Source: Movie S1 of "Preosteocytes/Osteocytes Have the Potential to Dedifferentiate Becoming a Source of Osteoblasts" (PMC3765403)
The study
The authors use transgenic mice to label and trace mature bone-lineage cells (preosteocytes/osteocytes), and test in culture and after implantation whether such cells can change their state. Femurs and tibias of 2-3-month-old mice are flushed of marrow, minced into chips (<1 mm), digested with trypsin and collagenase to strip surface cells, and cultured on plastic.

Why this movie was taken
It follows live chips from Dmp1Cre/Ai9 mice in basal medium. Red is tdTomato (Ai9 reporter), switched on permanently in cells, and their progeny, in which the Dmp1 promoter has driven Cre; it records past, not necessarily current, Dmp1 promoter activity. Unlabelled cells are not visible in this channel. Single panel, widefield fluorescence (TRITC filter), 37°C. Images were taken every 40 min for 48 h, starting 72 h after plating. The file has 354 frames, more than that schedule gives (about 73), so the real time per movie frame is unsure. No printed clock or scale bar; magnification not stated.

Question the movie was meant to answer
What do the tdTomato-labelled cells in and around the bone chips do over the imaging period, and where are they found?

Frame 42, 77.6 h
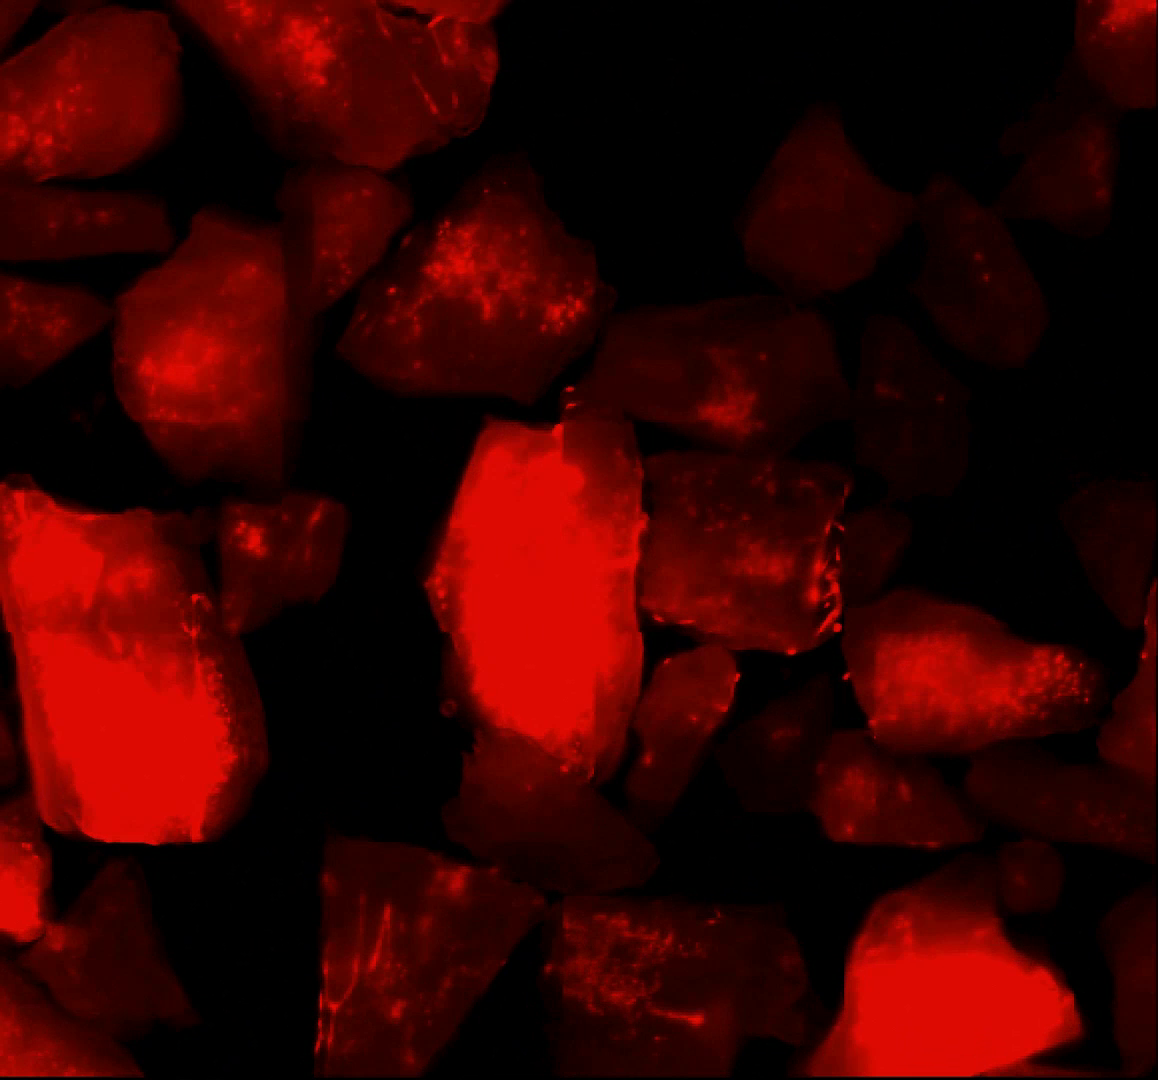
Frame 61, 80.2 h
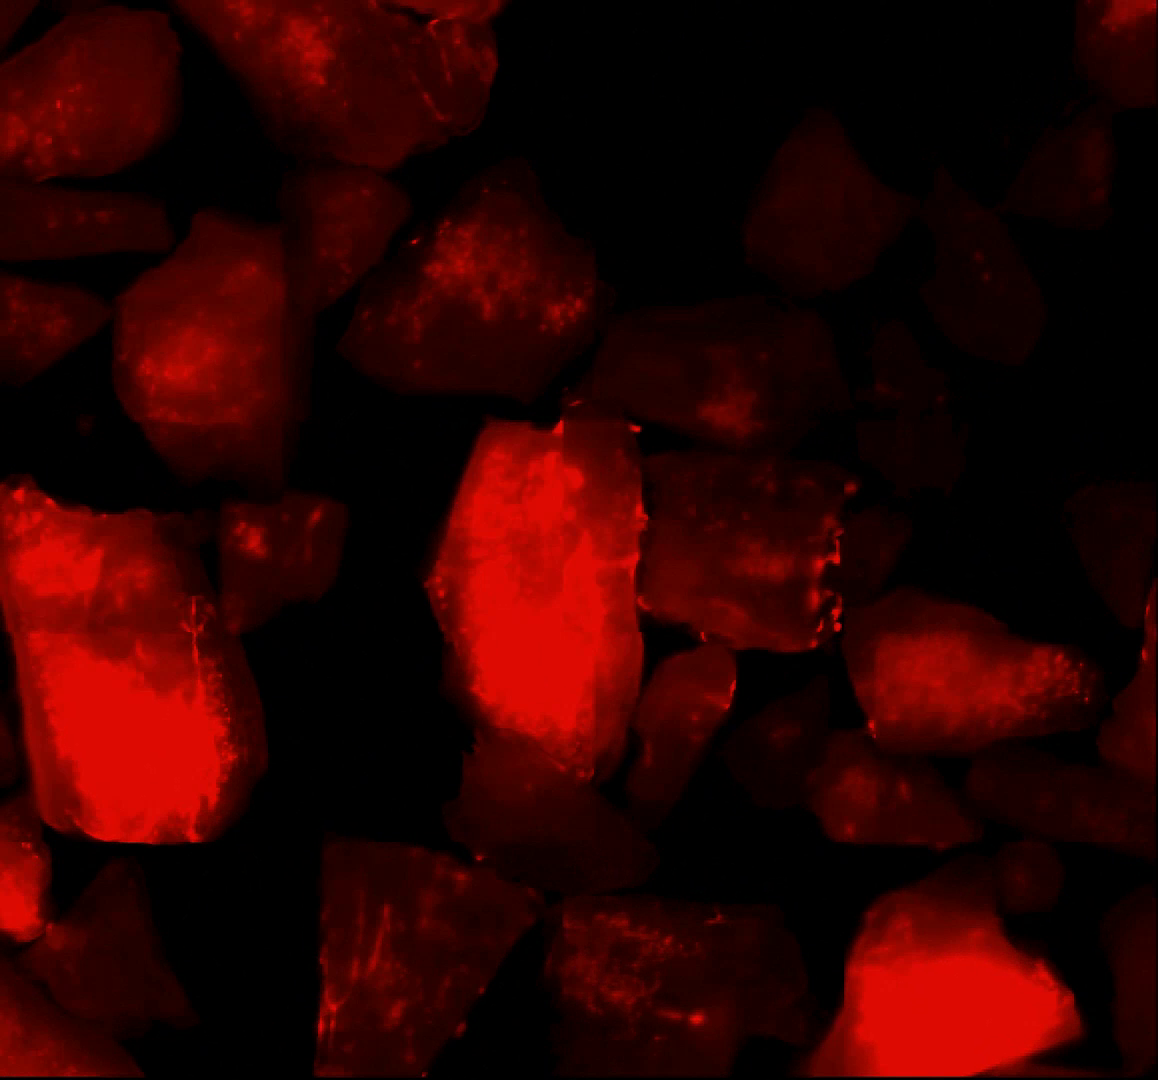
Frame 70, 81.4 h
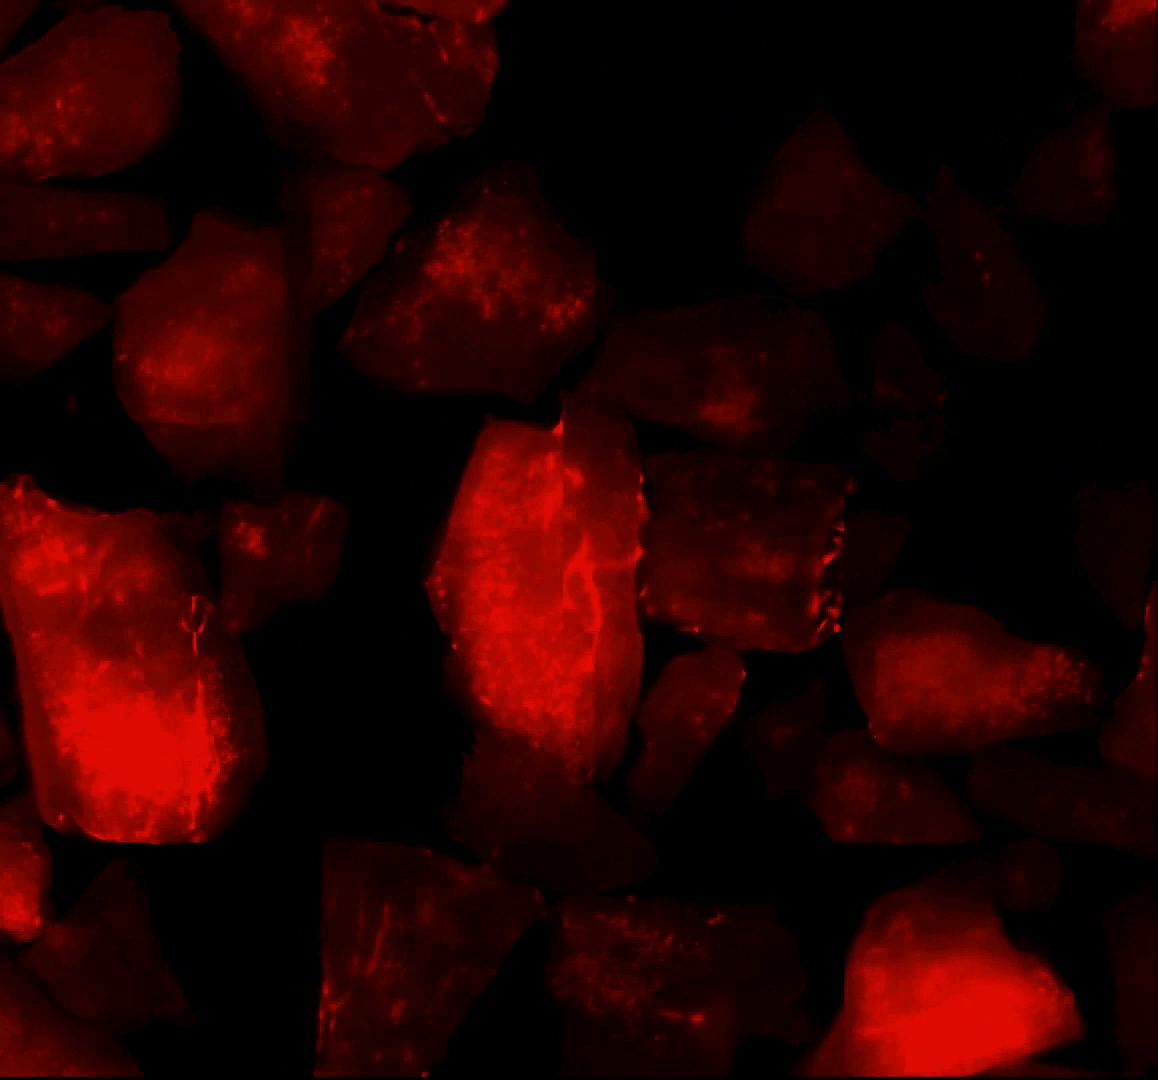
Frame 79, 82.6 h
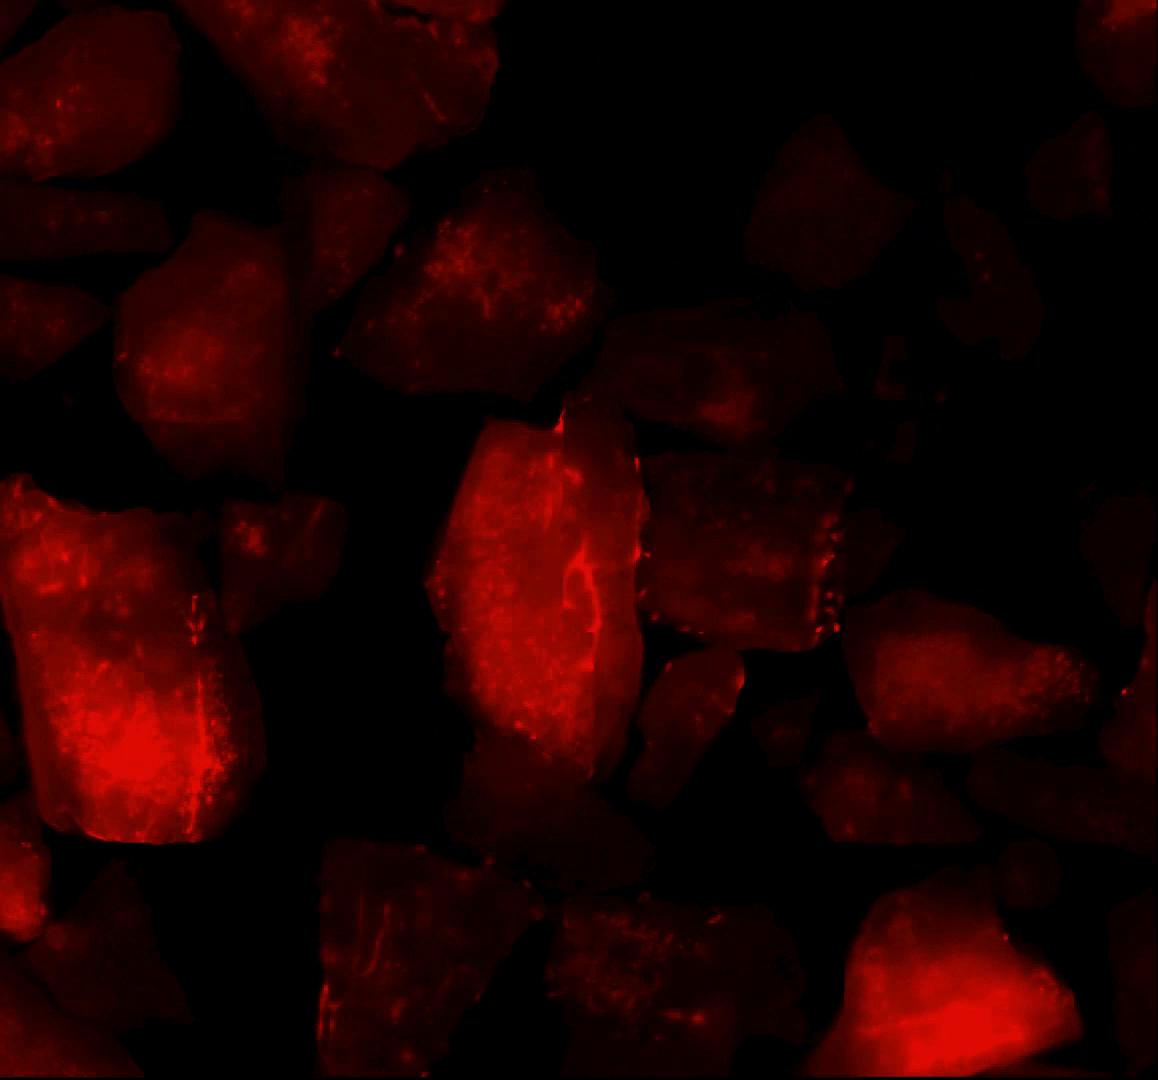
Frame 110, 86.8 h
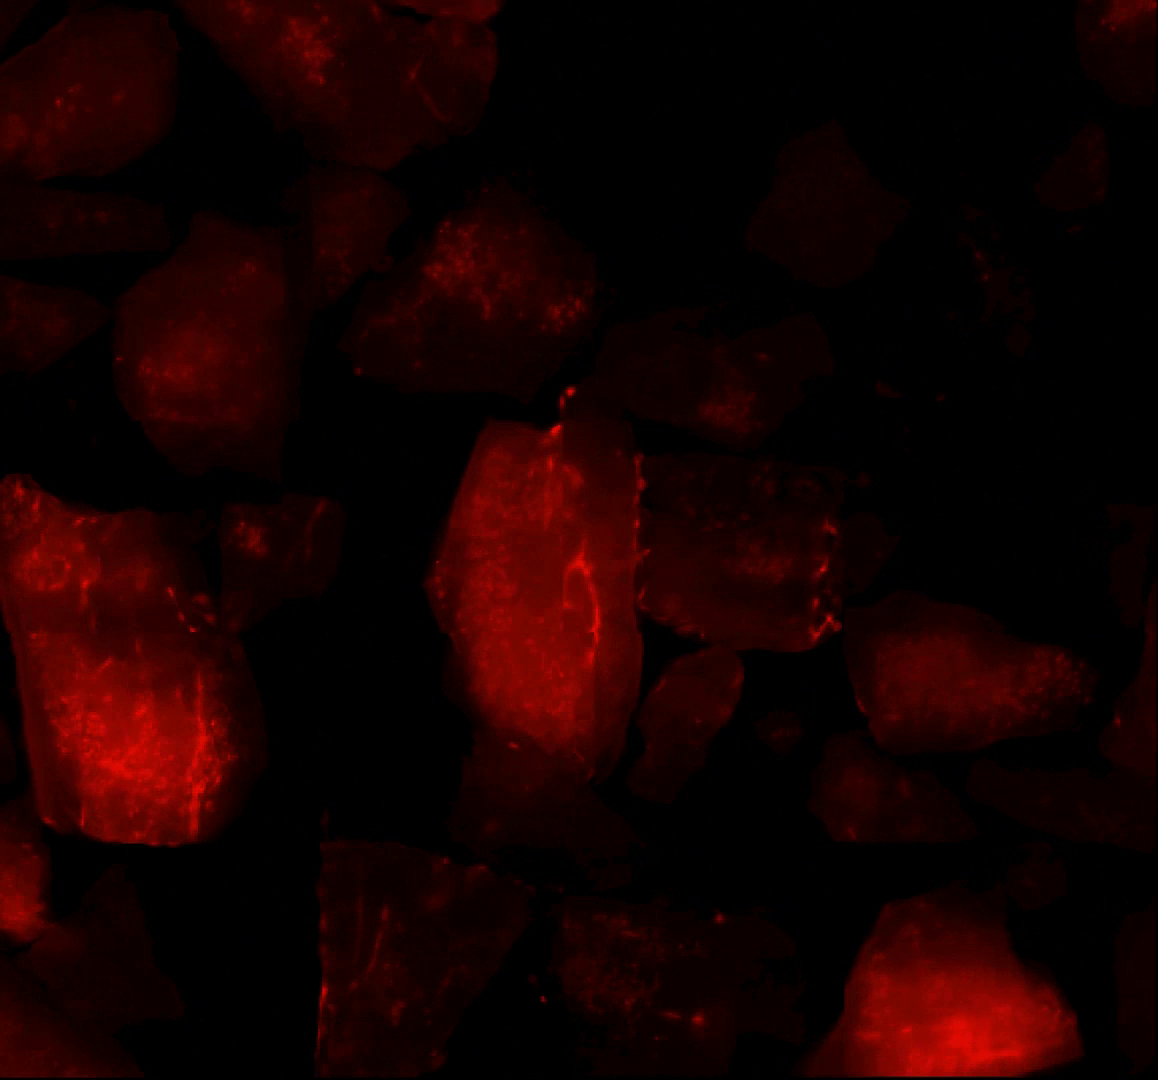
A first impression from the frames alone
A narrow line fans out into several motile cells at one spot, as a canal opening releasing cells might. Seen: at 72 h there is one line with a small spot at its head. By 74.7-77.4 h the head becomes a fork of about three or four bodies, by 84 h a V, and by 86.8 h separate slender cells that wander off. The notes call this a moving group, but the order (line, fork, fan, dispersal, more bodies than at first) also fits cells emerging one after another from a groove or vascular channel. Inference: this is the best candidate in the movie for cells leaving an enclosed space. Saturation at early times could hide cells already present, and division or unstacking of overlapping cells could raise the count.

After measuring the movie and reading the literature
Bone cells file along fixed tracks, then spread
In one cultured mouse bone chip, two bodies of red-labelled bone-lineage cells moved one after the other along a thin fixed line and joined cells spreading around an oval at its end; the line may be a blood-vessel channel, but the movie cannot show whether the cells were ever enclosed in bone.

What cannot be tested comes first: this is one widefield movie, without depth, nuclei or a canal marker. It cannot show that any cell was enclosed in bone.

On the large left chip a bright straight line ends near a small neighbouring chip. The first reader saw this end fork, open into a V and break into wandering cells. That sequence is there.

A profile down the line shows part of the reason. A first body slides up, its tail passing from y=660 to 636 (frames 8-47). A dark gap follows, then a second body climbs through it; its tail leaves y=673 at frame 53 and reaches 635 at frame 95, and by frame 98 that stretch is empty. The chip moves by 0.6 px or less. So two of two bodies tracked in the line arrived at the fork in succession, and there cells trace an oval on a stem.

Several measurements limit the reading. Line and head are visible from frame 1. At least one arm came from a cell already in the loop, which rounded up and re-spread. Blob counts rise, but unevenly and with a dimming reference. Later bodies also travel back down. A stitching seam crosses the fork and cuts bodies flat; I found no copied image across it, though without a positive control. The oval is not a reliable landmark later. Saturation hides where the bodies started.

On two other chips bodies move along fixed lines: a V on the top chip and a Y on the trapezoid chip. The central chip is unclear. That is three of four chips with line travel, and one of four with a fan-out. Bent or branched shared paths suggest vascular channels, but open grooves would also do.

The paper takes exit from chips as evidence that matrix-embedded cells mobilise, and shows one cell leaving a different chip; the passages and figure I read do not describe lines or canal mouths. It says that intracortical microvasculature survives its digestion. Labelled cells housed there could escape the wash; this is inference, and Fig 1 histology was not checked. Osteoblasts persisting in open canal mouths were proposed for grafts in 1918, and Dmp1-Cre cells are known to be motile, hence a new case of a known kind.

Time is unsure: Fig 3 labels frames about 290-346 as 72-86 h.

Verdict: sequential, guided movement is shown on one chip; release from a canal is plausible but untested.

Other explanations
1. Open surface groove, crack or vessel remnant guiding surface cells: about 40%. For: line sharp from frame 1, two-way traffic. Against: branched or bent paths on other chips; the paper's histology shows surface cells stripped before culture, though 72 h of culture precede the movie.
2. Cells only unstack or change shape, with no supply from the line: about 7%. For: bodies in the loop from frame 1, and the round body at frames 32-36 comes from within the loop. Against: two separate streams and the emptying line.
3. Division raises the count: about 5% as the main cause. For: one cell is round for about 5 frames. Against: no split seen; untestable without a nuclear marker.
4. Mosaic or display artefact for the motion itself: under 5%. For: a seam crosses the fork, gain drifts. Against: motion continues on both sides of the seam; no translated copies found, without a positive control. The seam does make the flat cut at the fork's base.
5. Cell identity (independent of 1-4): lining, stromal or myeloid cells rather than osteocytes. Cannot be separated here; the same cross also labels CD45+ myeloid and CXCL12+ stromal cells in marrow (PMC10725438).

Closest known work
Nearest, opened: PMC3765403 (source). Same movie; exit from chips reported. Left as new: on this chip cells arrive in succession along a fixed line, and similar line travel is seen on 2 more chips.
PMC10190229 (opened; 1918 abstract of Gallie and Robertson): in grafts osteoblasts persist on the surface and 'in the open mouths of the Haversian canals' and proliferate. Same idea of canal mouths as a source; no live imaging, no lineage label.
PMC6759523 (opened at passages): Dmp1-Cre/tdTomato cells are motile in calvarial cultures (4.8 um/h early, 0.7 um/h mineralising) and some move into lacunae. Same label and motility; not adult cortical chips.
PMC4420268 (opened at passages): PTH makes Dmp1-GFP+ cells motile; fully embedded cells did not appear to move more, and escape of deep osteocytes is judged unlikely. Bears against exit from deep lacunae.
PMC10725438 (opened at passages): Dmp1-Cre/Ai9 also labels myeloid and stromal marrow cells.
PMC4363588 (not opened, abstract seen): stromal cells from compact bone fragments. PMC10957947 (not opened, abstract seen): transcortical vessels with osteocytes in close contact.
Ten searches showed no live imaging of labelled cells filing along canals in cortical chips; they cover only titles and abstracts of open papers.

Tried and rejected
Brightness-step search for seams: confounded by 8-px compression blocks; temporal row correlation showed the seam at y 631-633.
Mosaic duplication: none found, but no positive control.
Drift as the cause: 0.6 px or less.
Oval as a permanent structure: mixed ranks, not established.
Frozen or repeated frames: none (minimum frame difference 0.97).
Saturation in a check used the wrong ceiling and is ignored; a check gives up to 57% of the lower line box and no more than 3% of the fan box.
One-way release: rejected, bodies also go back.
Fan-out as a general feature of line ends: rejected as unproven, 1 of 4 chips.
First row-correlation script ran out of memory.

